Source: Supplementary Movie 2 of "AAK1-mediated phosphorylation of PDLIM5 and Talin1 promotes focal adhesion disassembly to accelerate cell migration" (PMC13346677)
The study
The authors ask what the related kinases AAK1 and BMP2K, known from clathrin-mediated endocytosis, do in human RPE (retinal pigment epithelial, hTERT-RPE1) cells, including whether they have a role in focal adhesions, the sites where cells attach to the matrix.

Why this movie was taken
To follow AAK1 and PDLIM5, a protein associated with focal adhesions and actin, alongside a focal adhesion marker in living cells. RPE cells (labelled WT in the frames) co-express all three tagged proteins. They were seeded on collagen-coated glass and imaged immediately. The three side-by-side panels are mNeonGreen-paxillin (left, green; focal adhesion marker), mScarlet-AAK1 (middle) and PDLIM5-HaloTag (right, dye-labelled). The middle and right panels use multicolour intensity scales. TIRF microscopy shows only fluorescence close to the glass. The label states 5 hours, 1 frame every 3 minutes; the file repeats frames, with about 41 distinct. No clock or scale bar is visible in the frames supplied.

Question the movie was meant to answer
Where is each of the three proteins near the glass after seeding on collagen, and how do their distributions change and compare over time?

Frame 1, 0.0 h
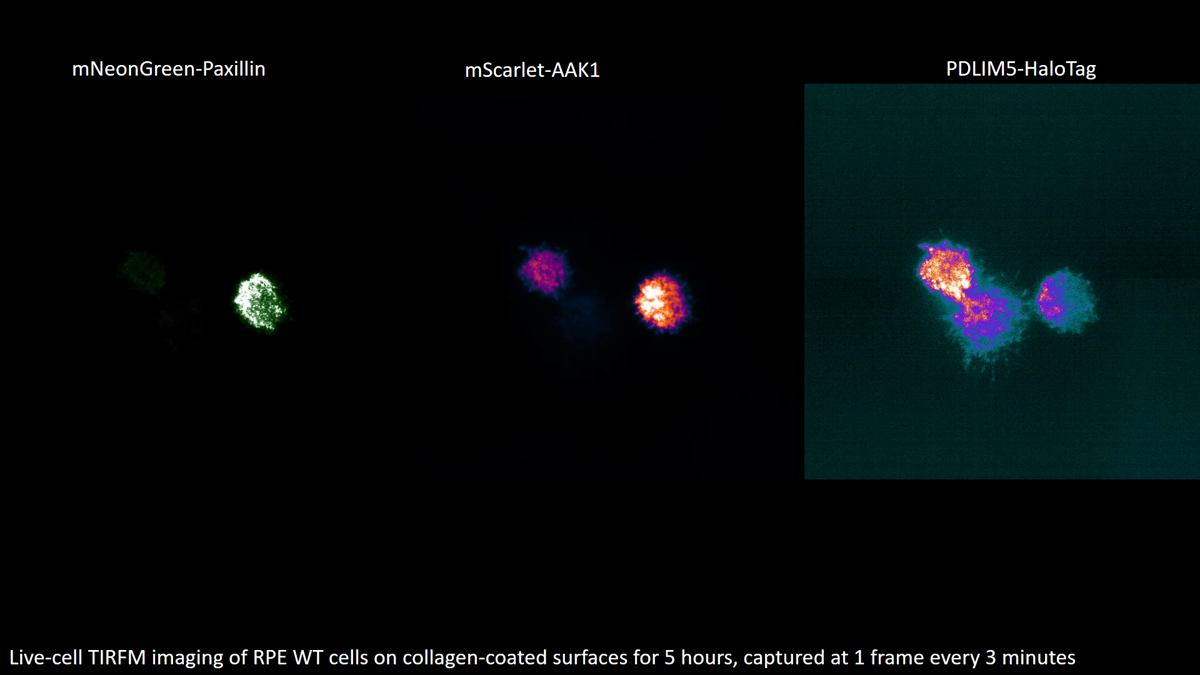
These RPE cells have only just settled on collagen and are at the start of spreading, with small, rounded contact areas and no elongated focal adhesions resolved yet. Normally, integrins bind collagen and cluster, recruiting adaptors such as paxillin. Actin polymerisation then pushes the edge outward, while myosin tension helps small adhesions mature into elongated plaques tied to stress fibres. PDLIM5, a PDZ-LIM protein, is known to bind α-actinin and so associates with actin bundles and adhesions. AAK1 is best known for phosphorylating the AP2 adaptor during clathrin-mediated endocytosis, which can also internalise integrins. The experiment asks whether AAK1 and PDLIM5 come to share paxillin's sites as adhesions form, or organise elsewhere.

For now, paxillin is mottled across the base of the most paxillin-rich cell, and AAK1 is broadly distributed there, strongest toward one side, perhaps where the membrane sits closest to the glass. PDLIM5 is also diffuse to granular, without obvious stress fibres, and reveals fine, filopodia-like projections around the touching pair of cells. The three cells differ greatly in label: the one richest in paxillin and AAK1 has relatively weak PDLIM5, probably reflecting unequal expression as well as contact with the glass. Overlap at this stage therefore cannot establish adhesion recruitment.

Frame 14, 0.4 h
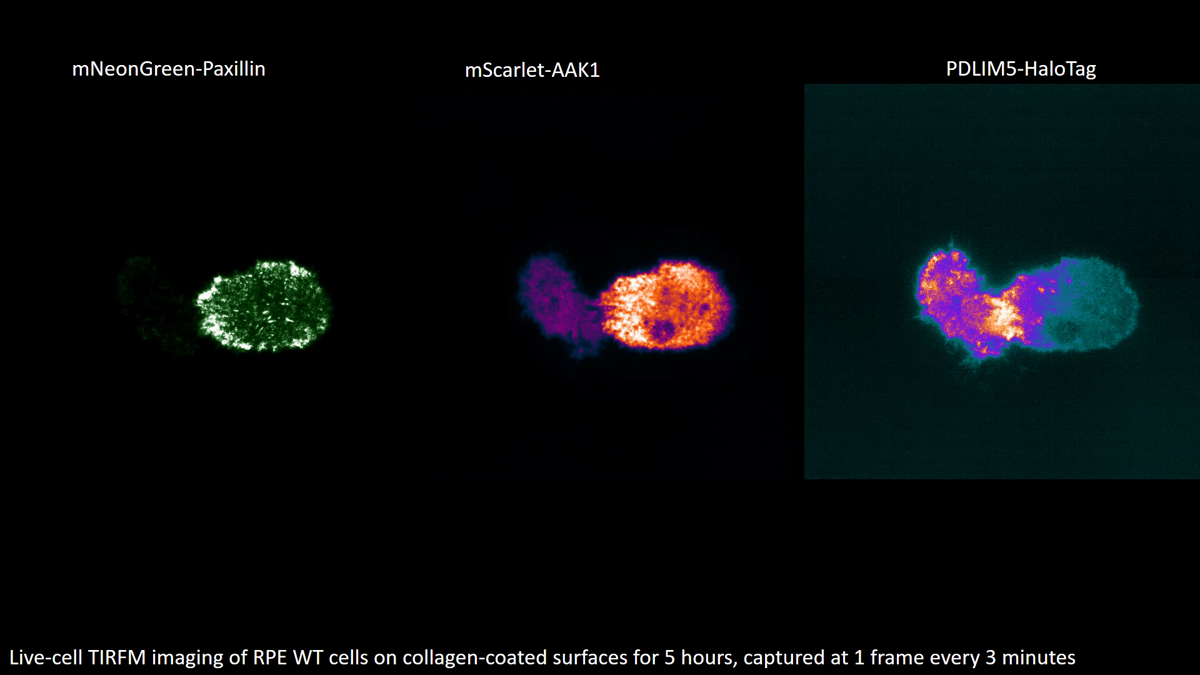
The paxillin-rich cell is spreading quickly and beginning to organise its attachments. Its contact area grows steadily to several times its starting size, lengthening both toward and away from its neighbours until it meets them. Paxillin shifts from a mottled patch to clusters at the margin, already evident by 0.2 h, and then to short, inward-pointing streaks, densest on the neighbour-facing side. This fits integrin clusters forming behind an actin-driven edge and starting to elongate under myosin pull, although neither actin nor force is labelled.

AAK1 remains broad across the base, but faint streaks now appear at the neighbour-facing edge, where paxillin is also rich: a hint of adhesion association, not proof. PDLIM5 also favours that side, but overlapping cells or closer membrane contact could raise both signals. A rounded gap in AAK1, faintly matched in PDLIM5, is probably a vacuole or membrane lifted off the glass.

Meanwhile the AAK1-positive neighbour extends a protrusion across the middle cell's territory, and filopodia-like projections around the pair become sparser.

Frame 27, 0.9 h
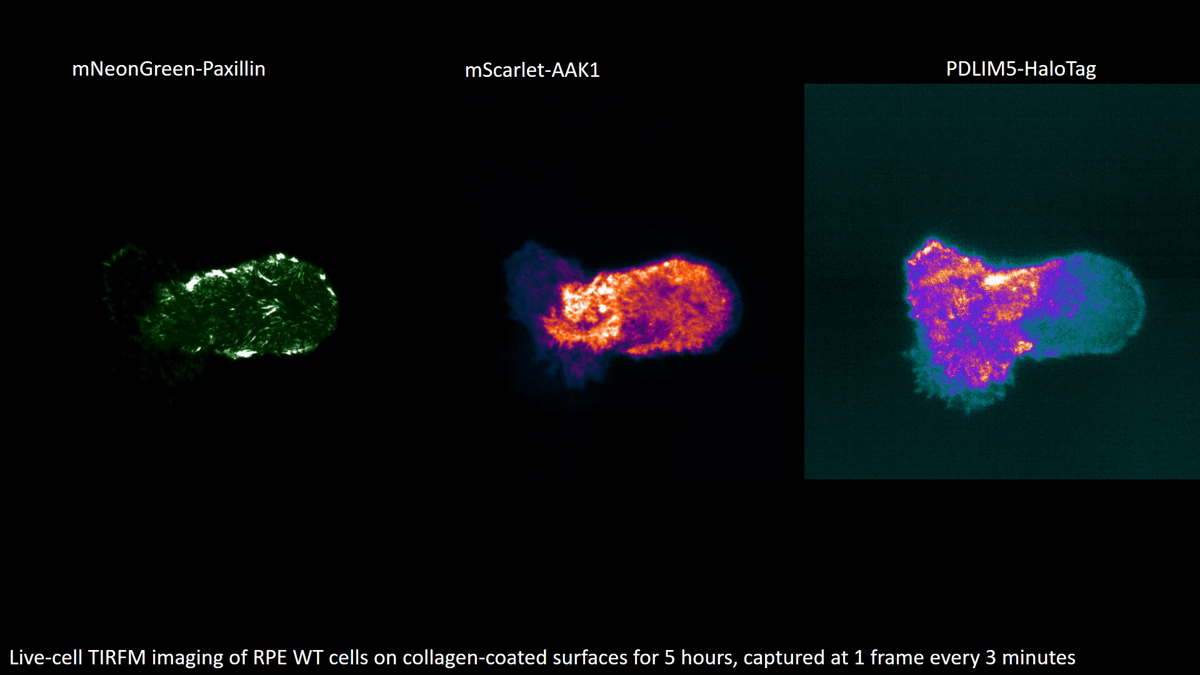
The paxillin-rich cell is turning its first attachments into longer, more selective adhesions while pushing farther into its neighbours' territory. Its dense neighbour-facing paxillin streaks thin out as that edge advances, suggesting early adhesions turn over behind it. Longer plaques now line the two flanks, with oblique streaks beneath the cell body, consistent with maturation under tension.

PDLIM5's broad patch at the contact breaks up, leaving a bright band along the concave margin between cells and a smaller spot on the opposite side. Both lie near paxillin-rich flanks, so PDLIM5 probably marks tensioned actin bundles and their adhesions, though overlapping cells may contribute. AAK1 is brightest in patches within the advancing overlap and traces parts of the flanks. Over the interior paxillin streaks both proteins are raised only weakly, though more than chance overlap would give. The co-localisation is therefore real but partial.

Meanwhile, the middle cell fans out a spiky protrusion with little PDLIM5, AAK1 or paxillin at its front, probably a young lamella. The earlier rounded gap disappears, so it was transient.

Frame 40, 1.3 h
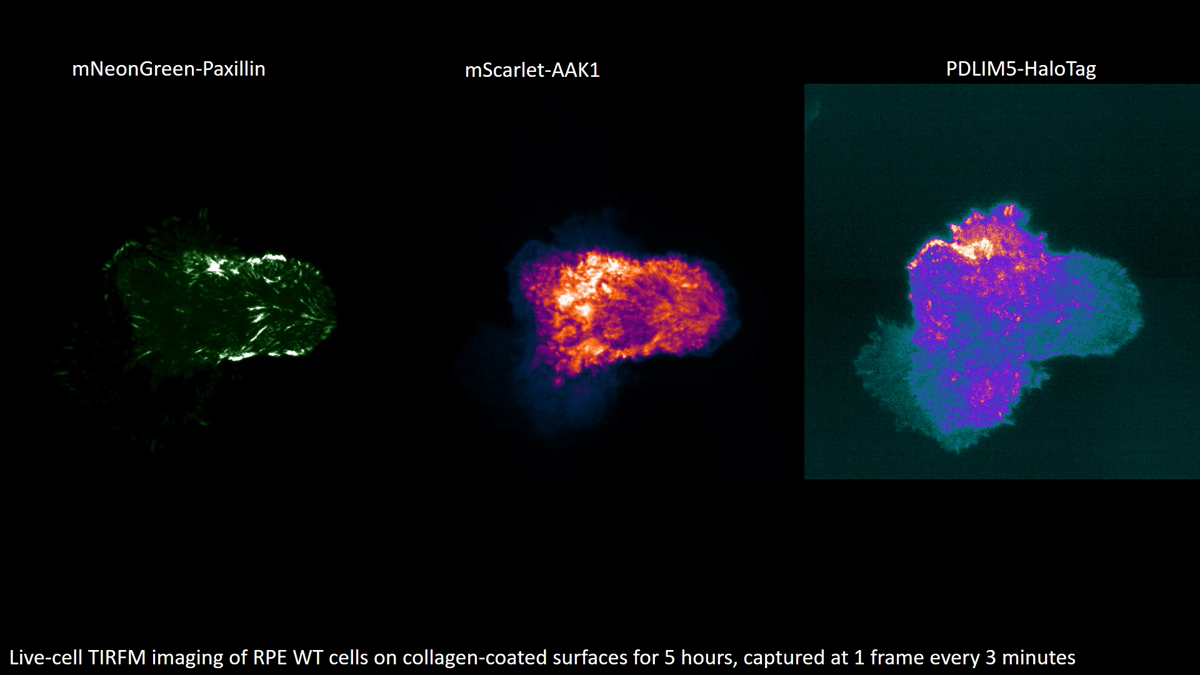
The PDLIM5-rich neighbours are now opening new fronts and building adhesions in them. A spiky lobe breaks out of the formerly concave margin by about 1.1 h and widens quickly, while another thin lamella fans out on the opposite side. Actin polymerisation probably drives both. PDLIM5 stays concentrated where the first lobe emerges, then also forms short radial streaks near its tip. Faint paxillin streaks appear in the same zone, and both proteins trace the adjoining curved margin. This strengthens the case that PDLIM5 joins some adhesions or their actin bundles, whereas AAK1 is dim and broad there, perhaps because that cell expresses little of it.

The paxillin-rich cell keeps pushing into the overlap, but its free end barely advances. Paxillin plaques there converge toward a slightly tapered tip, suggesting growing tension along the cell's axis. AAK1 becomes faintly fibrous at that end, yet its strongest patches remain in the overlap, beside one paxillin-rich cluster but extending well beyond it. Its match to adhesions is still partial.

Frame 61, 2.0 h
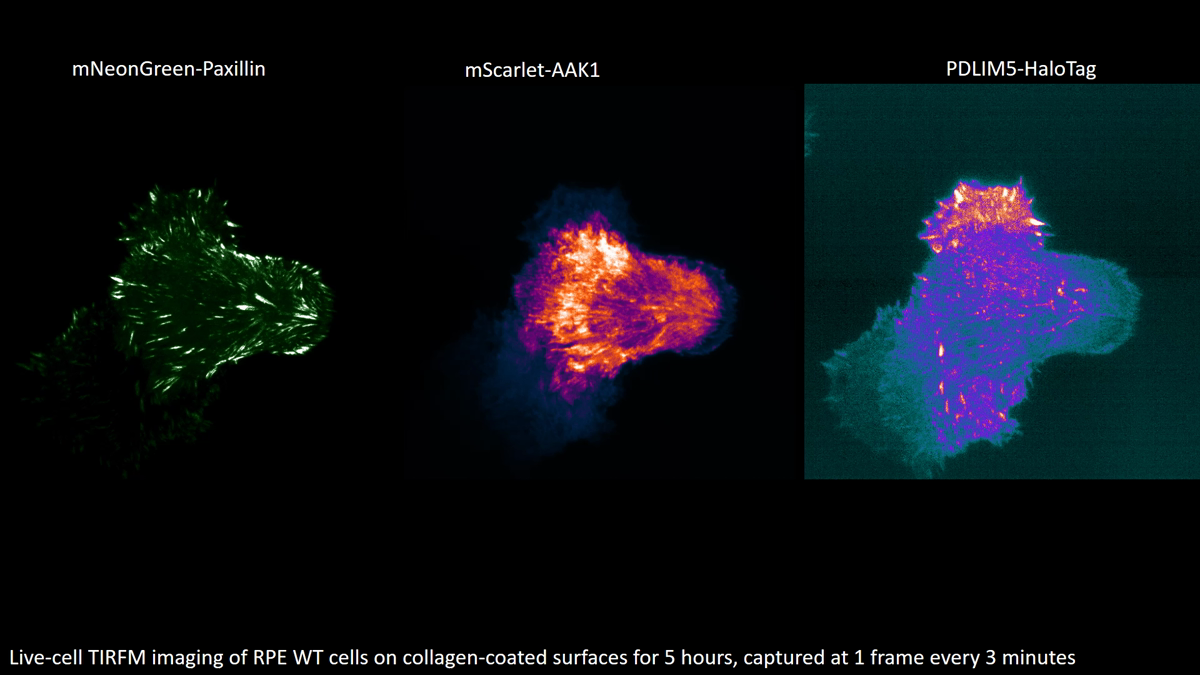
The cells are shifting from spreading toward anchoring and polarising. The PDLIM5-rich neighbour's new lobe widens fastest until about 1.7 h, then slows as its rim scallops between wedge-shaped plaques, as expected where contractile tension pulls on fixed adhesions. PDLIM5 and paxillin both mark these plaques, the clearest match so far, while AAK1 stays dim there. The PDLIM5 band along the old curved margin disappears by 1.7 h as that edge is remodelled. From about 1.7 h, sharper PDLIM5 streaks emerge at the cluster's opposite end and near the paxillin-rich cell's free end. Not all have bright paxillin counterparts, perhaps because expression differs between cells.

The paxillin-rich cell broadens into a fan at its overlapping end, while plaques converge toward its narrower free end, suggesting front–rear polarity. Its dense flank paxillin breaks into separate plaques. AAK1 gathers in a crescent behind the broad front and becomes more fibrous. It is locally raised over about two-thirds of this cell's interior plaques, far more often than at nearby positions, so AAK1 is modestly enriched at adhesions within its broad distribution. Its fine streaks fit where paxillin stood about 8 minutes earlier better than where paxillin goes next, suggesting that AAK1 arrives later or lingers longer.

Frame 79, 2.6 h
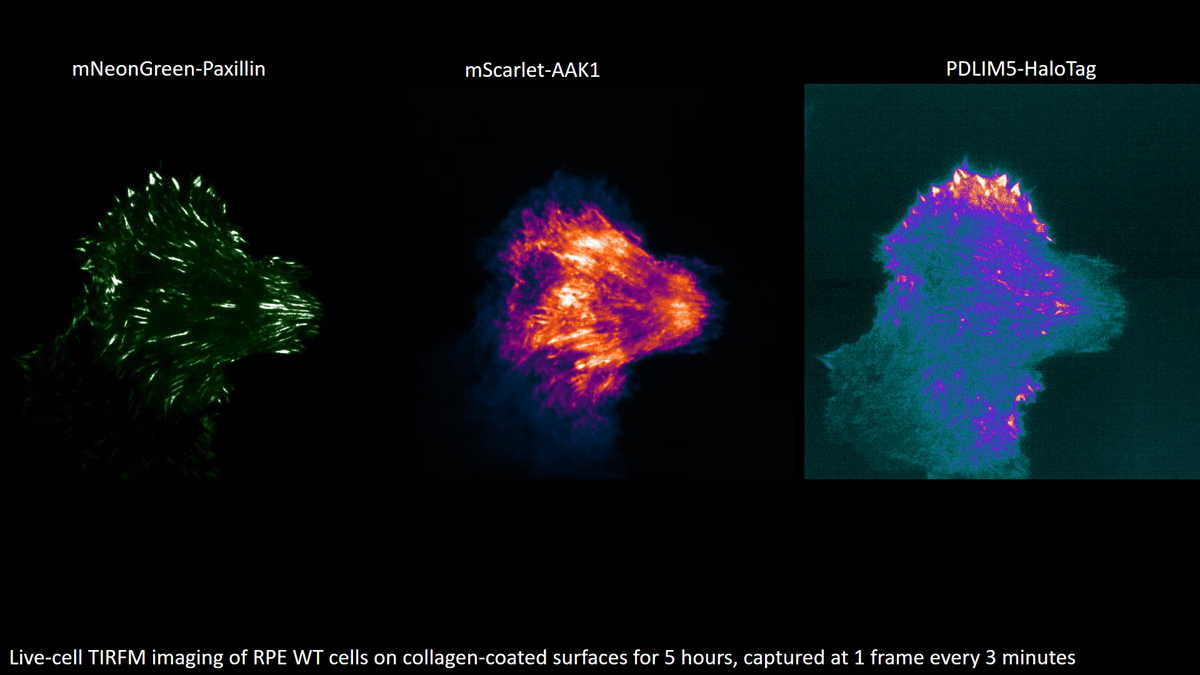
The cluster is consolidating its polarity, with one end widening behind new adhesions as the other narrows. The PDLIM5-rich lobe spreads sideways: a spotted bulge pushes out from about 2.1 h, and the notch beneath it largely fills by 2.6 h. This joins the scalloped tip into a broad arc edged by paxillin plaques, many with matching PDLIM5, further supporting its association with peripheral adhesions. PDLIM5 fades in the interior, including a bright streak lost after 2.2 h, as actin bundles and adhesions are probably remodelled, although bleaching could contribute.

The paxillin-rich cell's free end narrows and retracts slightly while its plaques lengthen into a converging bundle, as expected for a contractile rear. AAK1 brightens over this bundle, and its crescent separates into coarse, plaque-aligned streaks. That strengthens the link to adhesion architecture, but AAK1 remains broader than paxillin. PDLIM5 spots sit mainly toward the bundle's inner end, perhaps where stress fibres meet adhesions, though an overlapping neighbour could contribute them.

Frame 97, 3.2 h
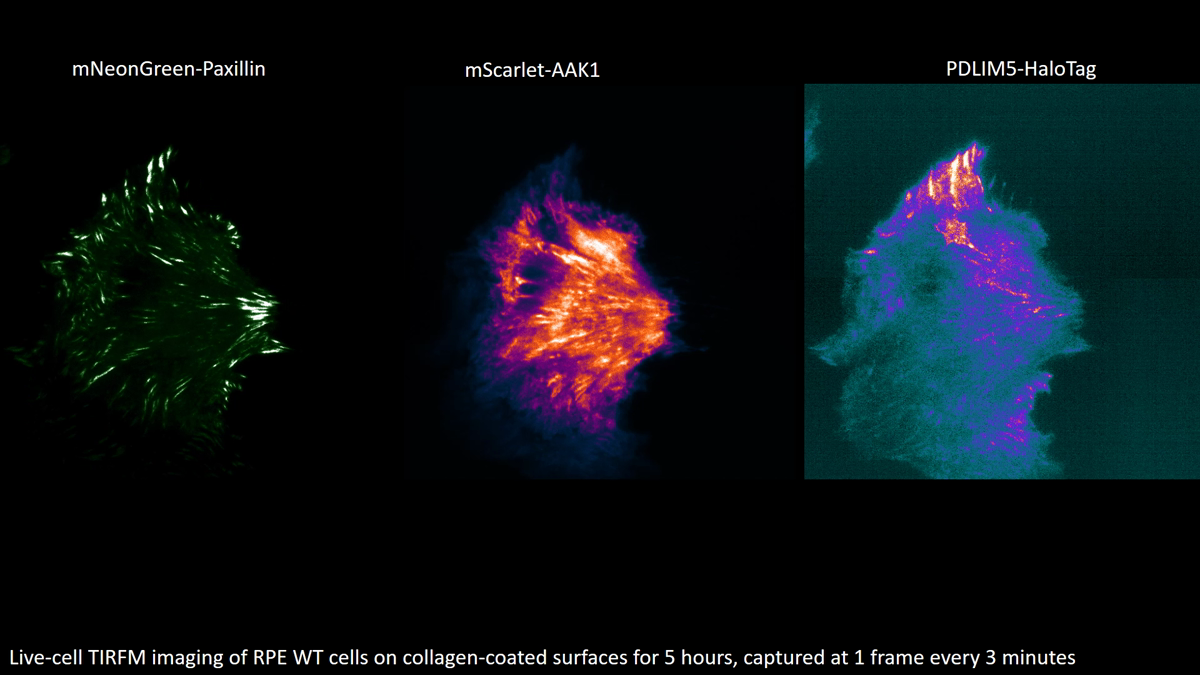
The paxillin-rich cell has begun to move as well as spread. Its free end pulls in, most sharply around 2.8–2.9 h, while its broad front advances modestly across the overlap. Rear plaques are drawn together into a dense, bright fan and a thin tail remains attached, consistent with contraction outpacing adhesion release. AAK1 forms continuous fibres radiating from this rear toward the front. It is locally raised over about four-fifths of the interior plaques, although its brightest patch extends well beyond paxillin. The proteins also differ in timing: AAK1 streaks fit where paxillin was about 8–17 minutes earlier, whereas PDLIM5 better fits where plaques are about to form and leaves sooner. That order suggests PDLIM5 belongs to assembly and AAK1 to older or declining adhesions.

The PDLIM5-rich lobe narrows into a peak: its tip keeps advancing while one flank withdraws, leaving fine retraction-like fibres by 3.2 h. Paxillin and PDLIM5 lengthen together in the surviving plaques, suggesting concentrated tension. Behind it, PDLIM5 builds a star-shaped patch inside a new AAK1-poor slit, without matching bright paxillin, probably a foothold of the PDLIM5-rich cell beneath its neighbour. A second AAK1-poor gap has dim PDLIM5, so membrane may simply sit higher there.

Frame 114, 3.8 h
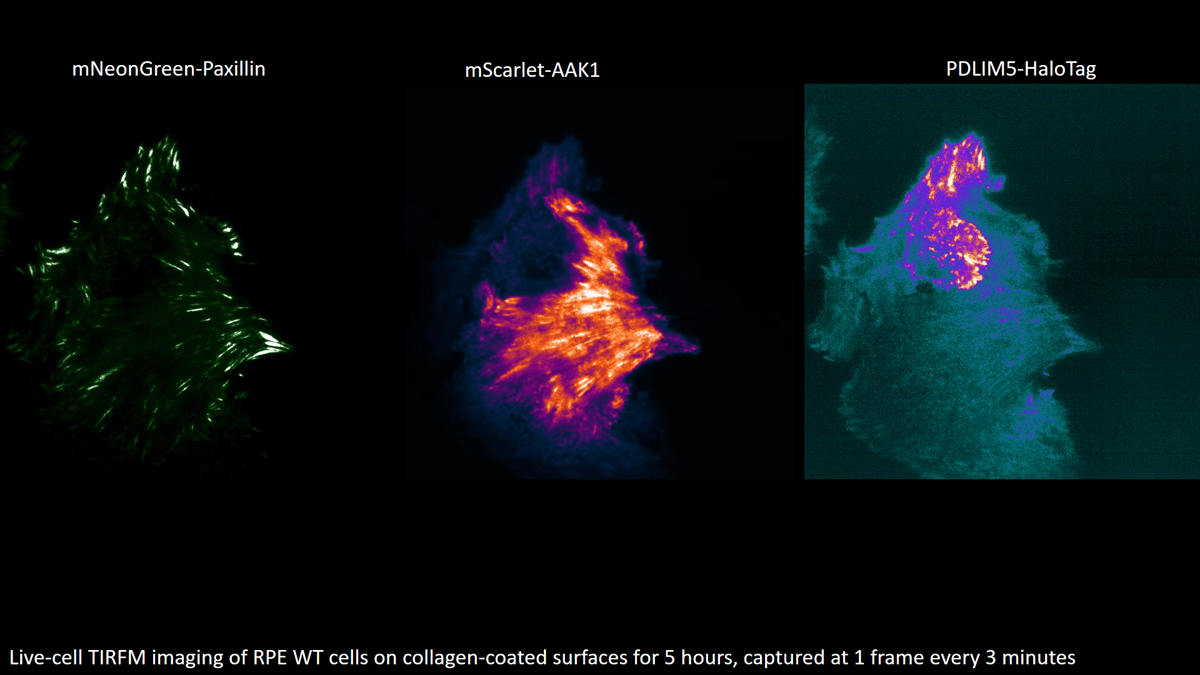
The PDLIM5-rich cell appears to be crawling beneath its AAK1-rich neighbour, competing for the same collagen. Its star-shaped PDLIM5 foothold splits by 3.5 h and then expands into a scalloped lobe, growing about fourfold by 3.8 h. PDLIM5 puncta and short streaks fill the lobe and crowd its leading rim. Paxillin is dim there, but its faint puncta and those of AAK1 share many of the same spots, so these are probably young adhesive contacts or simply points where the membrane touches the glass. The AAK1-poor gap expands and opens around this lobe, while AAK1 remains bright along the rim's far side. The AAK1-rich membrane is therefore probably lifted from the glass or withdrawn.

At the contractile rear, the upper paxillin fan disperses, mainly by 3.5 h, leaving adhesions concentrated at one tail tip. AAK1 extends along the tail while its fibres still converge there, and the PDLIM5 line to the rear fades. AAK1 thus follows the cell's adhesive axis more broadly than paxillin does, while remaining raised over most individual plaques.

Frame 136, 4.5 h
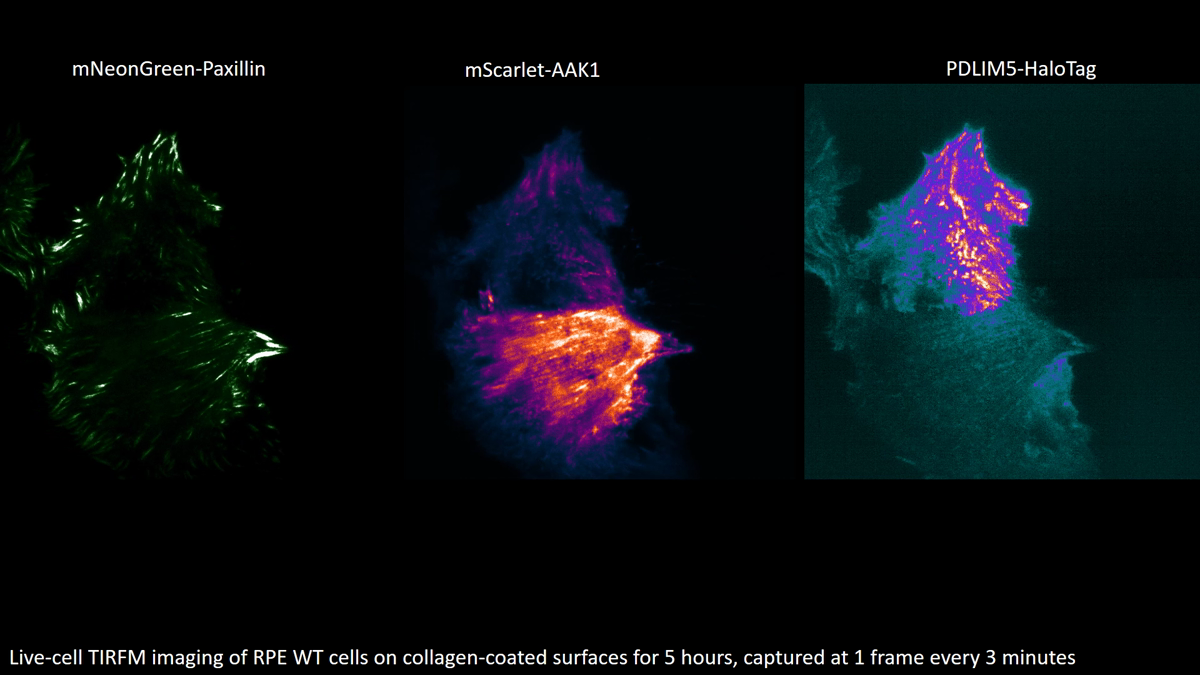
The AAK1-rich cell is giving up its arm along the cluster's outer flank, and the PDLIM5-rich neighbour is taking over that ground. The arm's AAK1 thins into islands by 4.1 h and is mostly lost by 4.3 h, as flank paxillin plaques also disappear, so adhesion release probably accompanies withdrawal. Scattered AAK1 specks outside the edge may be membrane left behind. PDLIM5's lobe elongates to meet a nearly straight border with the AAK1-rich cell, and its small side projection broadens into a lobe from about 4.3 h. This supports territorial replacement.

AAK1 gathers along that border and just inside the tail, where its fibres converge, while paxillin is brightest in the tail itself: shared architecture, distinct peaks. In the PDLIM5-rich cell's peak, however, faint AAK1 streaks run alongside the paxillin plaques and PDLIM5, a clearer hint of adhesion association despite low AAK1 signal. A compact PDLIM5 patch appears beside the tail from about 4.2 h and enlarges by 4.3 h, probably a neighbour starting to protrude into the concave margin. A fourth cell, rich in paxillin plaques but nearly lacking AAK1, spreads in and reaches the cluster's opposite flank by about 4.5 h. Its bright plaques with little AAK1 argue that AAK1 signal is not merely paxillin bleed-through.

